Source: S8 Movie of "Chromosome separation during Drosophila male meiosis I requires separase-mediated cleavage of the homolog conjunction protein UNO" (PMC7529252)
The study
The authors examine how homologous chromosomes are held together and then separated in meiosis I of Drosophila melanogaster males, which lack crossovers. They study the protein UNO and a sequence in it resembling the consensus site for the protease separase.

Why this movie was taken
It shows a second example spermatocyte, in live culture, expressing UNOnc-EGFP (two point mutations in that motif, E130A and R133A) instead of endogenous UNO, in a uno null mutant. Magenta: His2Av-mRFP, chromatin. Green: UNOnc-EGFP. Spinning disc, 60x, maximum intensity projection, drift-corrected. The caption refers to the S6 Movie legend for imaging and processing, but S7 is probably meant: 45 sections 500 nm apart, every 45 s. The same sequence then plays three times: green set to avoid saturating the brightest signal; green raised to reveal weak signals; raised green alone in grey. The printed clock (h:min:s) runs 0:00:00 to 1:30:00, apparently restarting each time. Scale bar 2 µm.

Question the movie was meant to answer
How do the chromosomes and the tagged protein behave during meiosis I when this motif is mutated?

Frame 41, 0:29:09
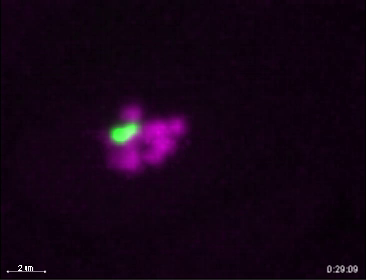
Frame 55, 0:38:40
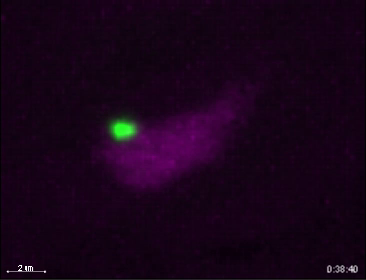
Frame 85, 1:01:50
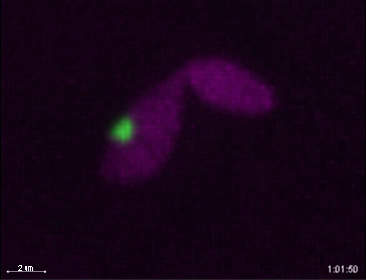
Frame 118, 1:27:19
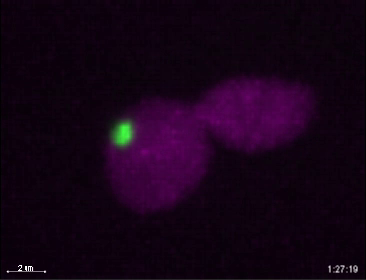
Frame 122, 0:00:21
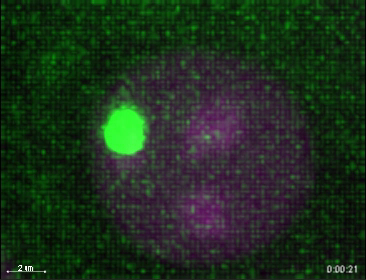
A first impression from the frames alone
Unparted chromatin elongates a second time, kinks and becomes two-lobed about 20 minutes after the failed anaphase. Seen: the mass is short and fairly straight at 44:51. It is long and bent at 52:34 and has a narrow neck by 1:00:17, with the far lobe tilted well away from the near lobe's axis. By 1:08:47-1:16:30 the lobes have shortened and rounded and the far lobe has swung back toward its earlier direction. Inference: a link pulled taut from both ends should be straight, so the kink argues against simple spindle tension. It fits better with buckling of a lengthening nucleus inside a confined cell, sideways displacement by a furrow or central spindle, or an envelope closing separately around two ends. The delay after decondensation suggests a late cytoskeletal event that runs although homologs never parted.

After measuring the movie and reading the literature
Undivided chromatin pinched in two by dividing cell
When paired chromosomes cannot let go, the single chromatin mass is later narrowed into two lobes at about the time and place where the cell divides, as the authors already report; its bend is real in this one cell, but the apparent second lengthening may be partly tilt or depth.

In Drosophila male meiosis I, separase must cut UNO before paired homologs can part. Here UNO cannot be cut. The question is why the undivided chromatin, about 20 minutes after failed anaphase, seems to stretch again, fold and become two-lobed.

What could not be tested comes first. This movie has no membrane, ring, tubulin or lamin marker and no z-stack. Cause, true length and true angle are therefore untested, and I could not resolve whether the furrow comes before the neck.

The shape changes are seen, in one cell. The mass shortens to about 7 µm at 42-49 min and reaches 10-11 µm by 51-58 min. The bend rises from under 20 to about 70 degrees and partly relaxes. The waist narrows from 2.2 to about 1 µm, then re-widens without being cut [8,19]. Lobe-axis angles agree on the rise [30], and no drift jump explains it [30].

The waist most likely reflects cytokinesis (about 75%). All three bridge cells become two-lobed. In separase-depleted S6 a dark cleft appears 20-25 min after anaphase where the mass narrows, and the bridge falls below detection [10,18,31,38]. In S8, opposed cytoplasmic notches appear from about 50 min, 21 min after anaphase, and by frames 78-90 line up within about 0.5 µm of the neck [30,38]. Against this, single notches of similar early depth occur before anaphase, the notch line is 1.1-1.3 µm off at frames 72-77, the green midzone band proved unspecific, and S7 shows no clear notch pair [23,38]. So furrow signs at the waist hold in 2 of 3 cells and cutting in 1 of 3.

The 'second elongation' is less secure. Most of it occurs in one 46 s step with lobe width and far-lobe brightness unchanged [19,23]. The preceding shortening came with a 30% loss of detected signal [23]. In S7, same z settings, a lobe vanishes and returns [35,36]. Tilt or depth loss would do this, but background correlation at frame 71 is inconclusive [36]. Neither S6 nor S7 shows a second elongation [19].

The bend cannot be a straight object in projection. It grows at nearly constant length, which argues against simple buckling; an off-axis furrow or rotating daughters is a guess that fits. S7 bends slowly while shortening and S6 hardly bends [9,10,19]. Later swelling and signal gain [23] fit envelope closure and nuclear import.

The source paper already says such chromatin is often cut by cytokinesis in telophase I, citing Fig 7C, which appears to be this cell and skips 36-78 min [16,39]. The nearest earlier paper, PMC4847790, says unseparated chromosomes are squeezed apart by the contractile furrow [25]. Only the swing and fold remain unreported in what I read. The original z-stack and a myosin or membrane marker would settle it.

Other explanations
1. Projection or depth change accounts for much of the 'second elongation' (about 55%, untested without z). For: one 46 s step; area 6255 to 7432 px with lobe width (50 to 52-53 px) and far-lobe brightness (48, 46) unchanged [19,23]; the earlier shortening came with signal falling 330k to 226k (frames 56-64), partly recovered with length [23]; projected cell area rose 33-34k to 45k px, though clipped by the frame edge [23]; S8 is about half as long as S6/S7 (10.5 against about 19 µm) [19]; in S7, same z settings, area jumps from 6903 to 14967 px in one frame as a lobe returns [35,36]. Against: no conclusive background jump at frame 71 (correlation 0.62, but 0.59 at frame 85) [36].
2. Real late spindle or cell elongation: about 35-40%, can coexist. Against: S6 and S7 elongate progressively, no second phase (0 of 2) [19].
3. Buckling in a confined cell: about 10-15%. For: bending follows lengthening. Against: bend grows at frames 74-80 at nearly constant length; S6 is longer and straight (7-13 deg, frames 73-87) [19].
4. Envelope closing around two ends independently of the furrow: about 15%. Signal gain and swelling from frame 78 (sum 275k at 76 to 749k at 116) [23] and re-widening fit nuclear import. No lamin marker.
5. Bend as pure projection of a straight object: rejected, since a straight rod projects straight; true angle unknown.

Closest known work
- Nearest: PMC4847790 (opened by keyword [25]). Separase-depleted spermatocytes with EGFP-tubulin: unseparated chromosomes 'squeezed apart by the contractile furrow into two daughter cells or as a single mass into one daughter cell'; bi-lobed DNA with a bridge in 67% of telophase I. Same: undivided mass, two-lobed outcome, cause. Differs: separase loss rather than uncleavable UNO; bend and length not described in the passages read. Left as new: only the swing and fold, in one cell.
- PMC7529252 (source, opened [16,20]): same conclusion for UNO-nc.
- PMC9767379 (opened by keyword [32]): massive telophase I bridges with persisting UNO-TEV when TEV is absent; no bend in passages read.
- PMC8870657 (review, opened by keyword [33]): normal spermatocyte furrow and central spindle.
- PMC8699595, PMC10131833 (search openings only [34]): chromatin bridges in mammalian cytokinesis.

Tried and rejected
- Drift or border artefact at frames 70-71: rejected [30].
- Straight-rod projection as cause of the bend: rejected on geometry.
- Stage refocus at frame 71: inconclusive [36].
- Green transverse band as furrow marker: dropped, not specific to the event [23].
- Cytoplasm-outline notches: informative only as an opposed pair near the neck from frame 78; single notches of 2.5 µm occur before it, and S7 gives no clear pair, so the method has no second positive control [38].
- Cell area: clipped by the frame edge, weak [23].
- Centreline method loses a lobe in S6 after frame 90 and in S7 at frames 51 and 71-76; those values are not used for length [19].
- S6 neck zeros after frame 93 mean 'below threshold' only [31].

